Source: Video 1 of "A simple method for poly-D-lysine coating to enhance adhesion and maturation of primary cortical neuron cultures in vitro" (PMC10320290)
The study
The authors grow primary cortical neurons from wild-type C57bl/6J mouse embryos (E15.5-E17) on glass coverslips coated with poly-D-lysine (PDL) in different ways, either adsorbed or covalently grafted, and compare the cultures by morphology, patch clamp and calcium imaging.

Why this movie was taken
It is one of a pair comparing many neurons at once on two coatings. From the file order and the figure legend, this one is most likely the culture on adsorbed PDL (PDL6, 20 µg/ml, pH 6), and Video 2 the one on grafted PDL (GPDL9, 5 µg/ml, pH 9.7); no label in the frames confirms this. Neurons were infected at day 2 in vitro with AAV2/php.eB-hSyn-GCaMP6s, a calcium sensor that gets brighter when calcium rises, and filmed at day 9 by fluorescence (FITC filter set), shown in grey. Single panel; no stimulus is described. The frame interval is not stated, and no clock or scale bar is visible in the frames supplied.

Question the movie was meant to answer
Does calcium fluorescence change over time in neurons on this coating, and if so, where, how often and how strongly?

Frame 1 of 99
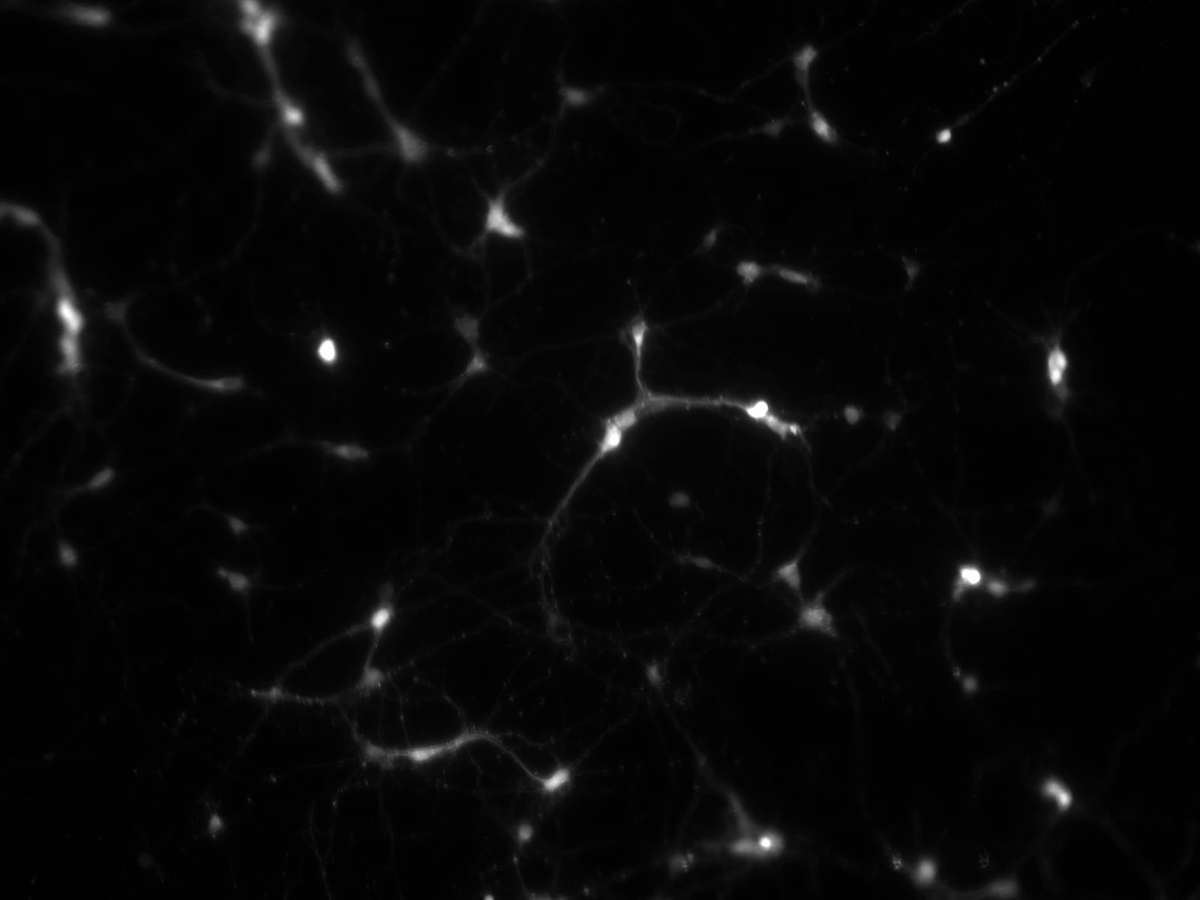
These are cortical neurons nine days in culture, an age at which, in similar cultures, excitatory and inhibitory synapses are forming; in mouse cultures on electrode arrays, bursts emerge around day 7 and strengthen until about day 14 [PMC4320829]. Each spike opens voltage-gated calcium channels, and NMDA receptors can add calcium during synaptic drive; GCaMP6s binds that calcium and brightens, then fades over a second or more as pumps and exchangers clear it, so a burst blurs into one slow transient. The synapsin promoter largely restricts the sensor to neurons, so any glia would go unseen. With no stimulus described, the movie tests whether the cells fire on their own, and whether alone or together.

The neurons have built a sparse but connected network: many somata sit in pairs or short chains joined by thick processes, probably bundled neurites, with thin, partly beaded neurites crossing between them. Such clustering could reflect cells holding to each other more than to the polylysine, as reported for stem-cell-derived neurons kept for over a month on adsorbed polylysine [PMC6515982], but one field cannot show that.

Most somata are dim to moderate and a few are very bright. A single frame cannot separate active cells from those with more sensor or high resting calcium; the compact soma with no obvious neurites sits at the display ceiling and may be calcium-overloaded and unhealthy, but changes in it would be hard to see. A large body with several neurites may be one multipolar neuron or two touching somata.

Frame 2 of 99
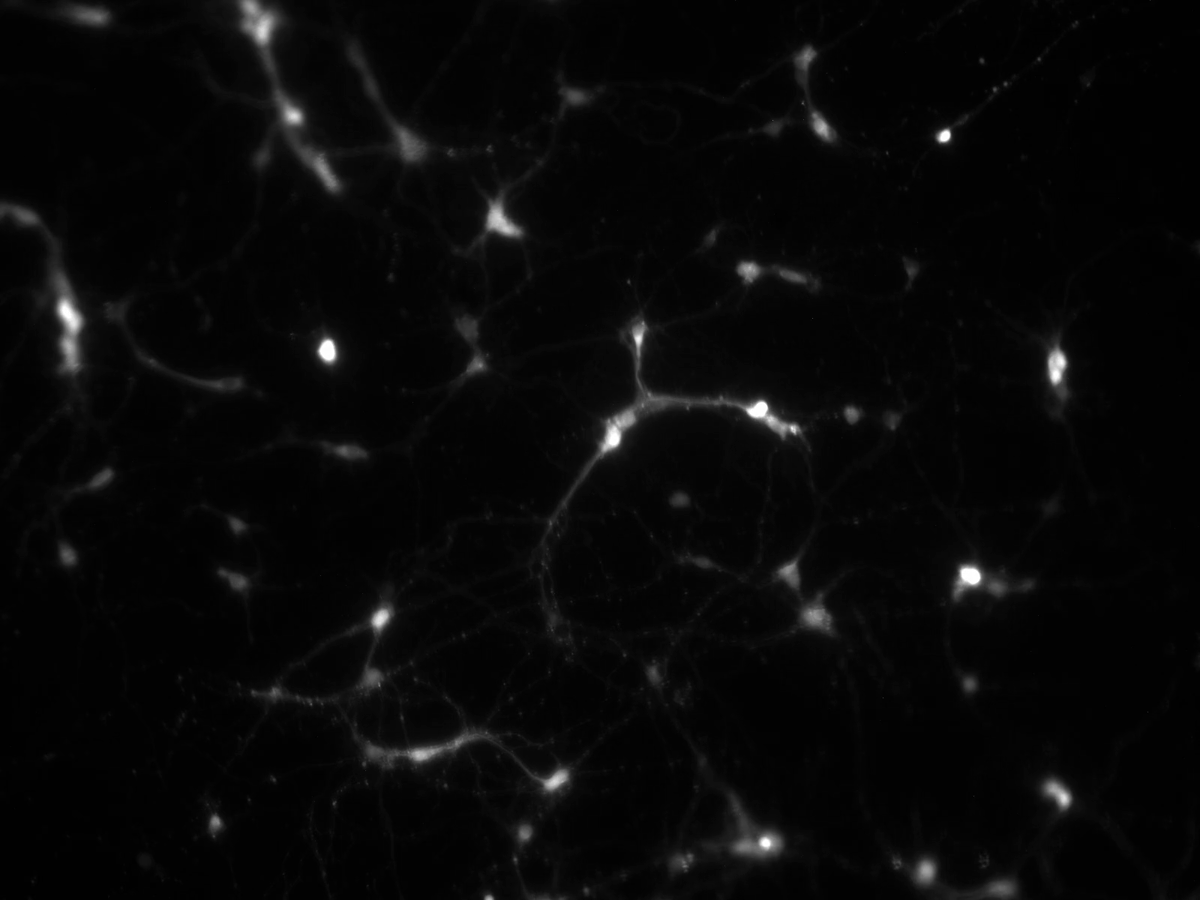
The cells differ between these two frames in a way that one short step of calcium change is unlikely to explain. Several lose signal at once: the small soma beside the very bright cell near the right edge falls by about a third, as does the soma of the dim curved chain near the left edge. Others gain, including the tiny bright soma on the beaded process at the upper right, up by about a third, and the linked pair above the bright chain. Spikes could brighten a cell quickly, but a simultaneous, scattered mix of large falls and rises, with no wave along the neurites, looks more like two separate moments. The first frame is therefore probably out of sequence, and this second frame is the safer resting level.

The compact soma without obvious neurites stays at the display ceiling, so its steadiness says little: high sensor content, sustained high calcium or a hidden transient are all possible. The large double-lobed body barely changes in soma and neurites, so it shows no detectable burst here. Quiet gaps between bursts are common in young cortical cultures, and one interval says nothing yet about whether the network can fire.

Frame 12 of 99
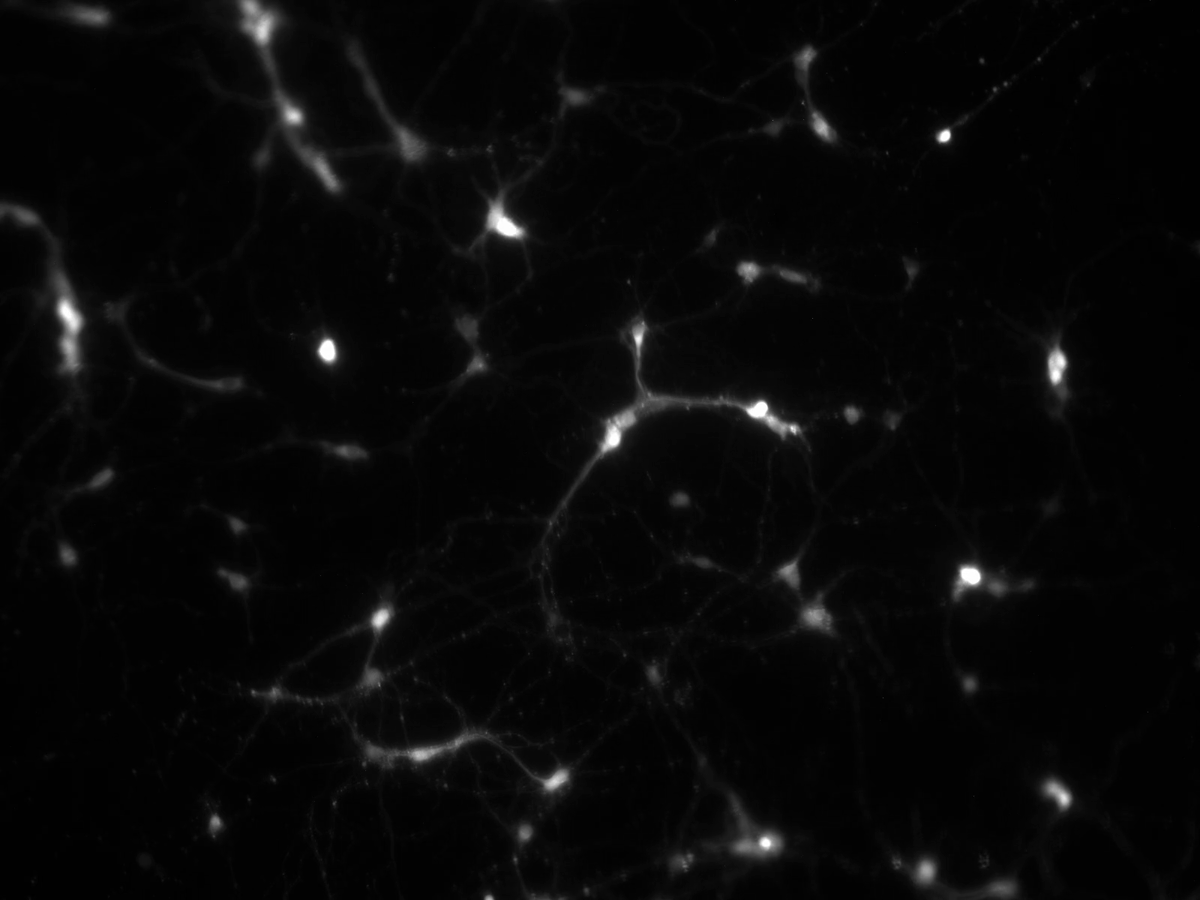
One neuron has now fired strongly, the first large calcium event here. The lower lobe of the large double-lobed body rises by about a third some four frames before the end of the interval, dips slightly, then flares abruptly to nearly twice its starting level, while the upper lobe changes by only a few per cent. The sharp boundary suggests two touching somata, since calcium would be expected to spread through a shared cytoplasm. A strictly local rise within one cell is less likely.

The two-step onset fits a few spikes followed by a stronger burst opening voltage-gated calcium channels. Thin neurites brighten at the same time, including ones far from the pair that run toward the linked somata at the top of the field. Glare could not reach that far, so spikes probably invaded the processes.

The attached cell stays near rest, so touching does not guarantee firing together. A few other sites rise modestly in the same frames: a stretch of thick process in the upper-left chain, and the dim round soma enclosed by the curved bundle, up by about a fifth. They could share synaptic drive with the bursting neuron or coincide by chance. Most somata stay quiet, so this is not a network burst. A return to baseline would separate a transient from lasting calcium overload.

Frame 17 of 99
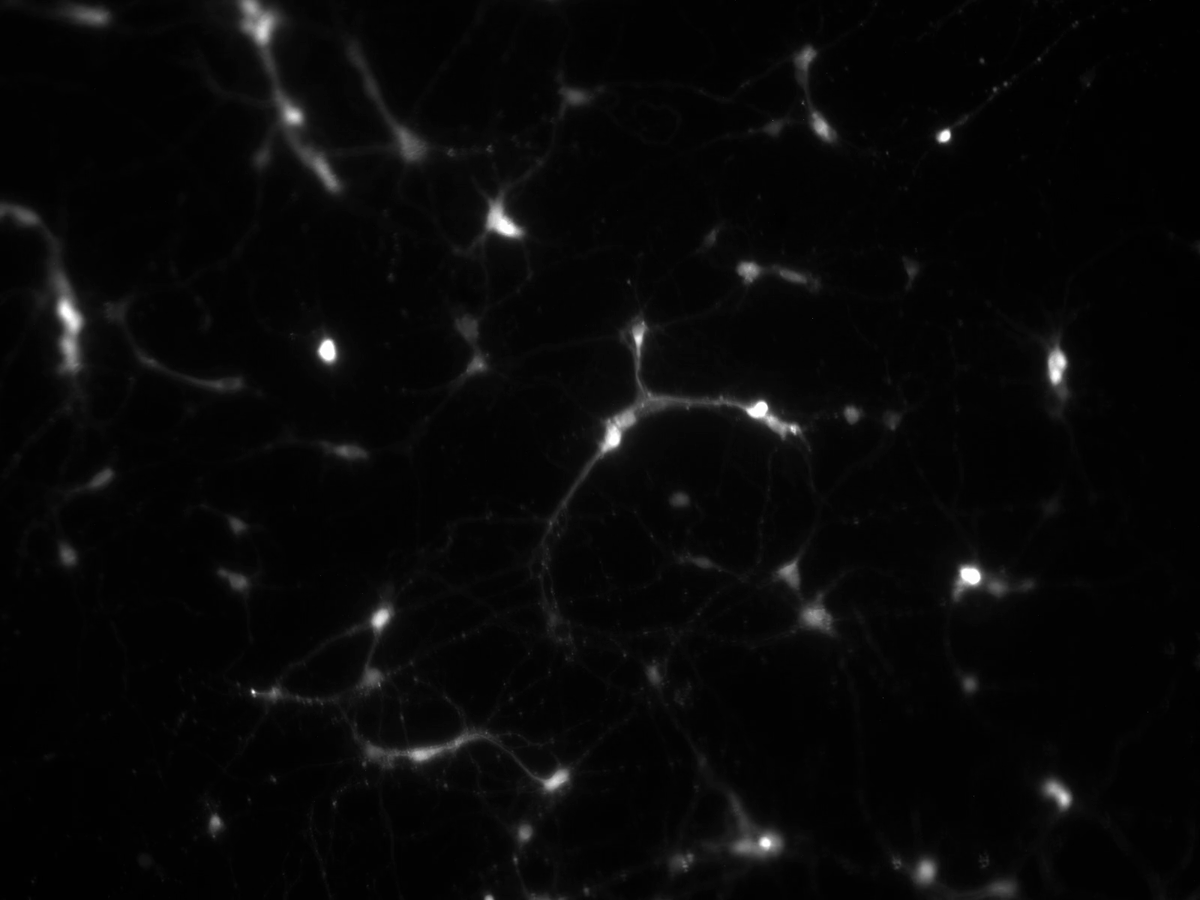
The neuron that fired is now clearing its calcium: its soma peaks one frame into the interval and then dims, and its brightest zone shrinks to a smaller core, though it is still well above its starting level. A fast rise with a slow fall is what a short spike burst looks like through GCaMP6s. The decay reflects both calcium removal and slow release from the sensor, and argues against lasting overload. The lack of a new rise up to this point suggests that firing stopped or slowed, although the fall levels off in the last frame.

The thin neurites fade too, including those running well away toward the top of the field. This supports a real calcium rise in its processes over glare alone. The attached soma stays about level, still favouring two cells. The two fainter sites that rose with the burst also fade.

Elsewhere, a small swelling at the outer end of a neurite in the lower-left cluster more than doubles in brightness over about three frames while nearby somata stay steady. It brightens in place on a structure already visible, so local calcium entry in a varicosity or neurite tip is more likely than drifting debris. No other soma flares, so the burst has recruited no strong followers.

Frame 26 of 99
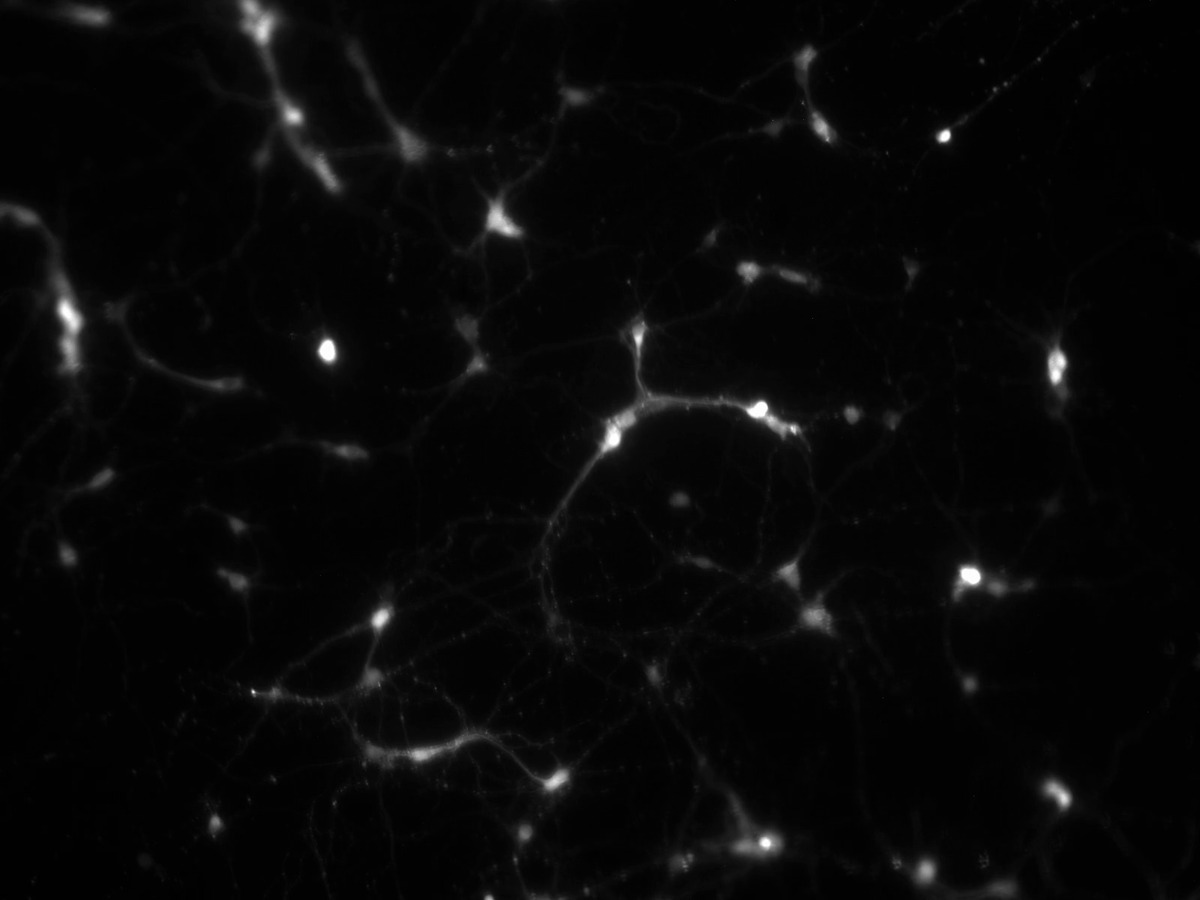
The first neuron fires again before it finishes recovering: its soma brightens by about a sixth in the first frame of the interval, close to its earlier peak, and its distant neurites brighten slightly with it. The first flare was therefore part of a train of at least two bursts. The soma then falls steadily almost to the level of the attached cell, with only a slightly brighter lower edge left. The smooth fall suggests that pumps and exchangers now restore low calcium without another strong burst, though weak continued spiking could be hidden in the slow sensor decay. This recovery makes repeated brief firing far more likely than calcium overload or a dying cell.

A second cell shows a small transient. The dim soma at the upper end of the thick process that climbs from the lower edge rises by roughly a fifth, peaks about two frames after the first neuron's re-firing, and returns to rest. It could be a follower, but no connection can be traced and one coincidence is weak evidence.

The attached soma stays nearly steady, and so do most other cells. The swelling at the neurite end in the lower-left cluster stays bright and fades only slowly, so its calcium clears far more slowly than that of the firing soma.

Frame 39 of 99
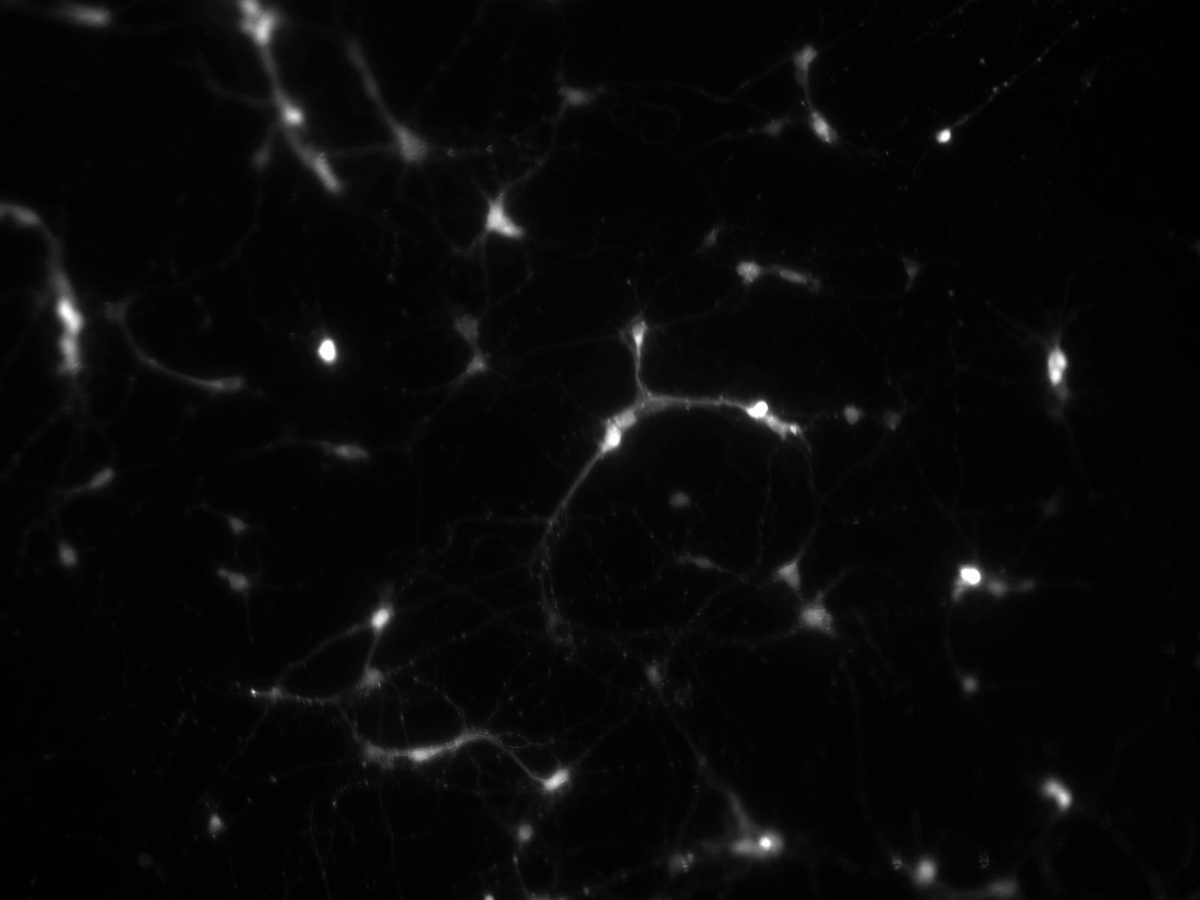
Another neuron now shows a transient: the soma at the end of the dim curved process near the left edge brightens by about half over three frames, together with the neighbouring stretch of its process, then decays toward a level slightly above its earlier rest. The fast rise and slower fall fit a short spike burst seen through GCaMP6s, so the ability to fire is not limited to the first cell. The first neuron does not flare with it, and most other somata hold their levels, so the drive was local or intrinsic.

The neuron that fired first continues its recovery. One small, brief step up early in the interval may be a few extra spikes, then the soma dims a little further and nearly matches the attached cell. This slow tail is what remains as pumps and exchangers bring calcium back toward rest and GCaMP6s gives up its last bound calcium. Its neurite that curves away below also fades a little close to the soma.

The attached cell is level in its soma, but the process at its top brightens slightly near the end, with little change in the neighbour. The compact bright soma is at the display ceiling and gives no information. Firing is so far sparse and scattered, with no shared burst.

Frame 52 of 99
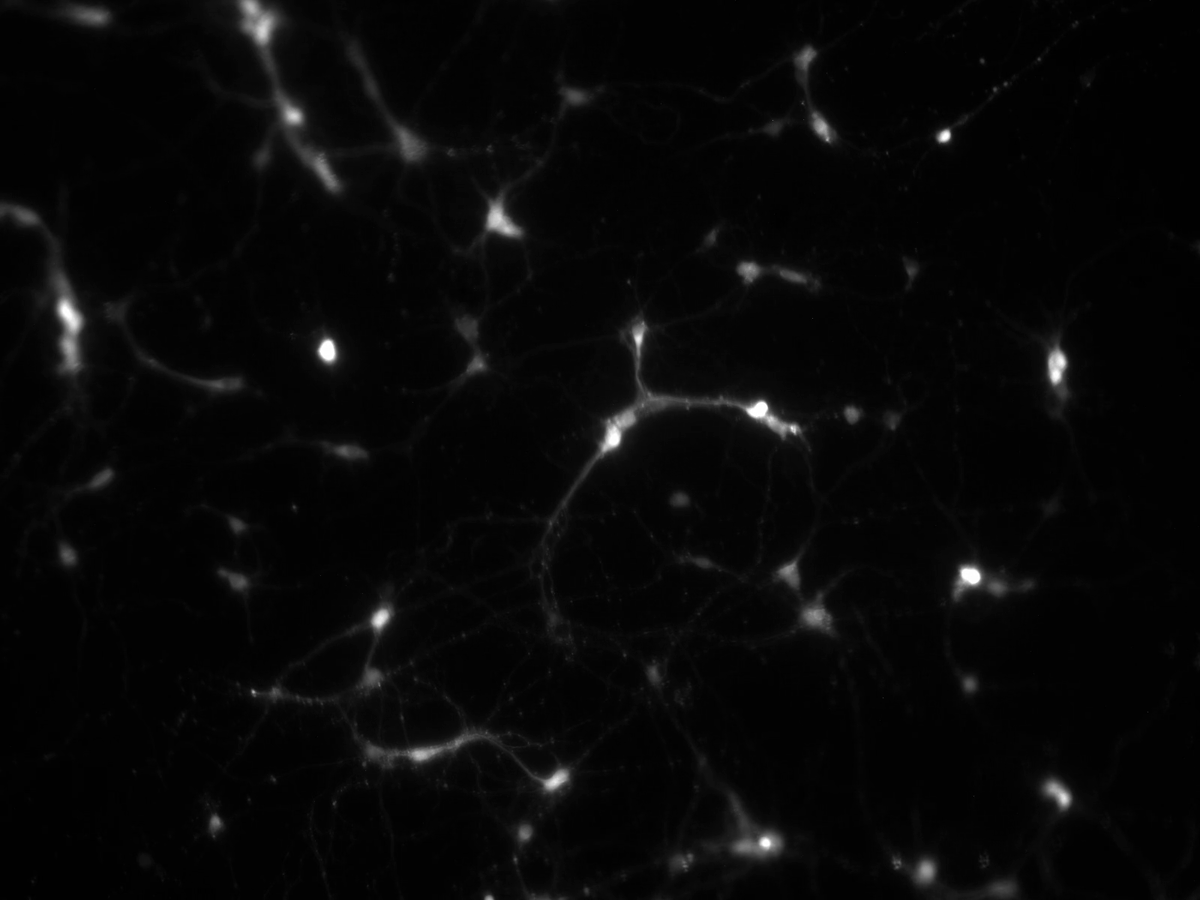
The network stays close to rest: no soma flares, and the neuron that fired first drifts a little lower before rising again by about a tenth near the end. That small rebound could be a spike or two, but is too slight to call a burst. The cell appears able to hold its calcium low after the earlier train, and is not driven to fire strongly again here. The slight brightening in the process at the top of the attached cell fades back during the interval, a course that does not follow its neighbour and so again favours two cells.

The cells linked to the pair through the neurites below stay dim, with no delayed response. Synapses may be sparse, weak or balanced by inhibition, and subthreshold input would probably leave no visible somatic signal, so this silence does not show that the cells are unconnected. The soma of the dim curved chain near the left edge rises only marginally again.

The swelling at the neurite end in the lower-left cluster loses some of its brightness without moving, which fits slow local calcium clearance. A separate small spot, left of that cluster's upper soma and away from any clear neurite, begins to brighten in the last few frames; a small varicosity or cell fragment is possible.

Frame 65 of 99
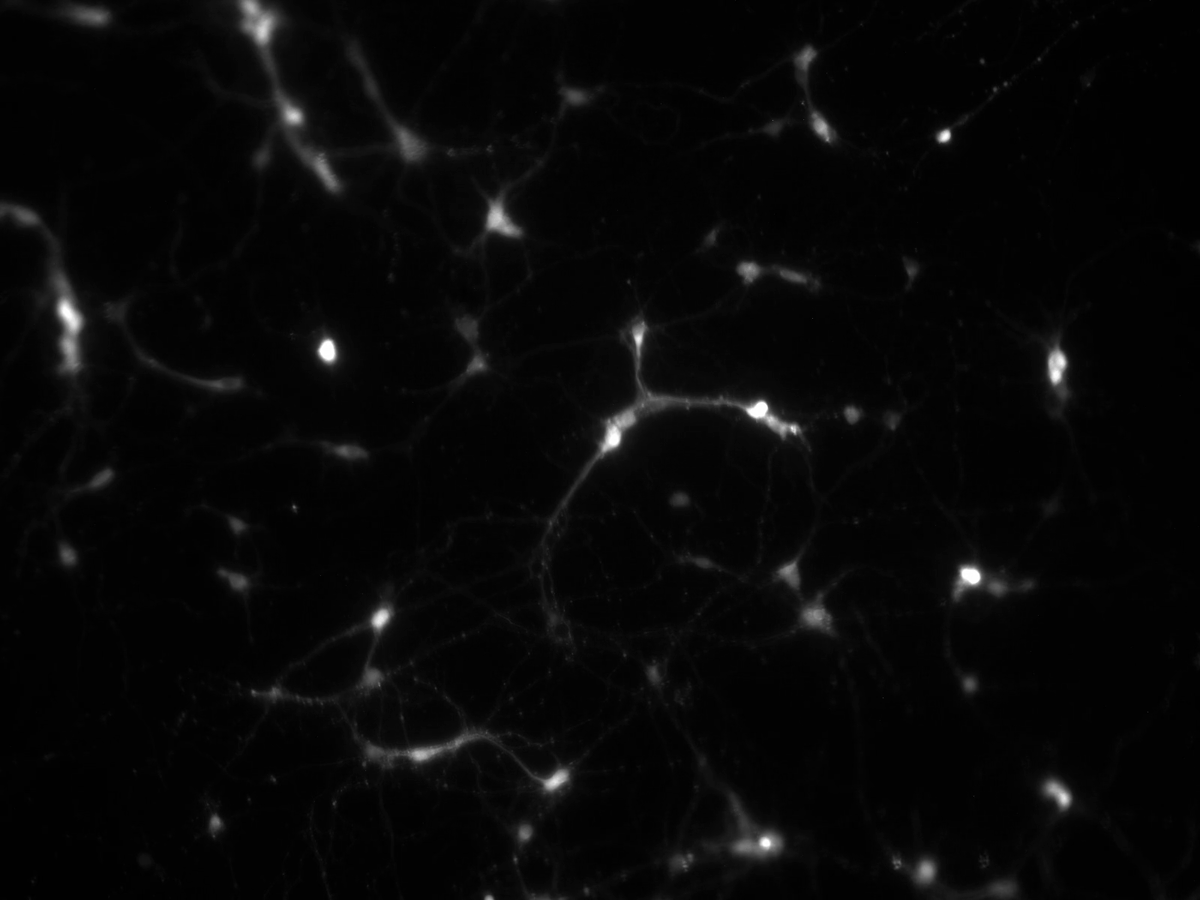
The network still produces no shared burst, but calcium probably rises briefly in a thin process near the left edge. A faint curved neurite above the dim, curved chain of cells, barely detectable at first, brightens within about two frames partway through the interval, stays visible for five or six frames and is fading by the end. No nearby soma visibly brightens with it. It could be an axon carrying spikes from a cell outside the field, or a dendrite taking in calcium locally at synapses; its source cannot be traced. A change limited to one process, while its neighbours stay sharp and steady, argues against a focus shift.

The neuron that fired first dims further in its lower soma, still losing a little calcium long after its last strong burst. The neurite-end swelling in the lower-left cluster also returns almost to its starting level, in place, consistent with slow local calcium clearance. The isolated spot left of that cluster's upper soma reaches a plateau and then starts to fade without moving. These small, slow, local signals differ from the fast somatic transients; they may come from varicosities or fragments with poor calcium clearance, though nothing here identifies them.

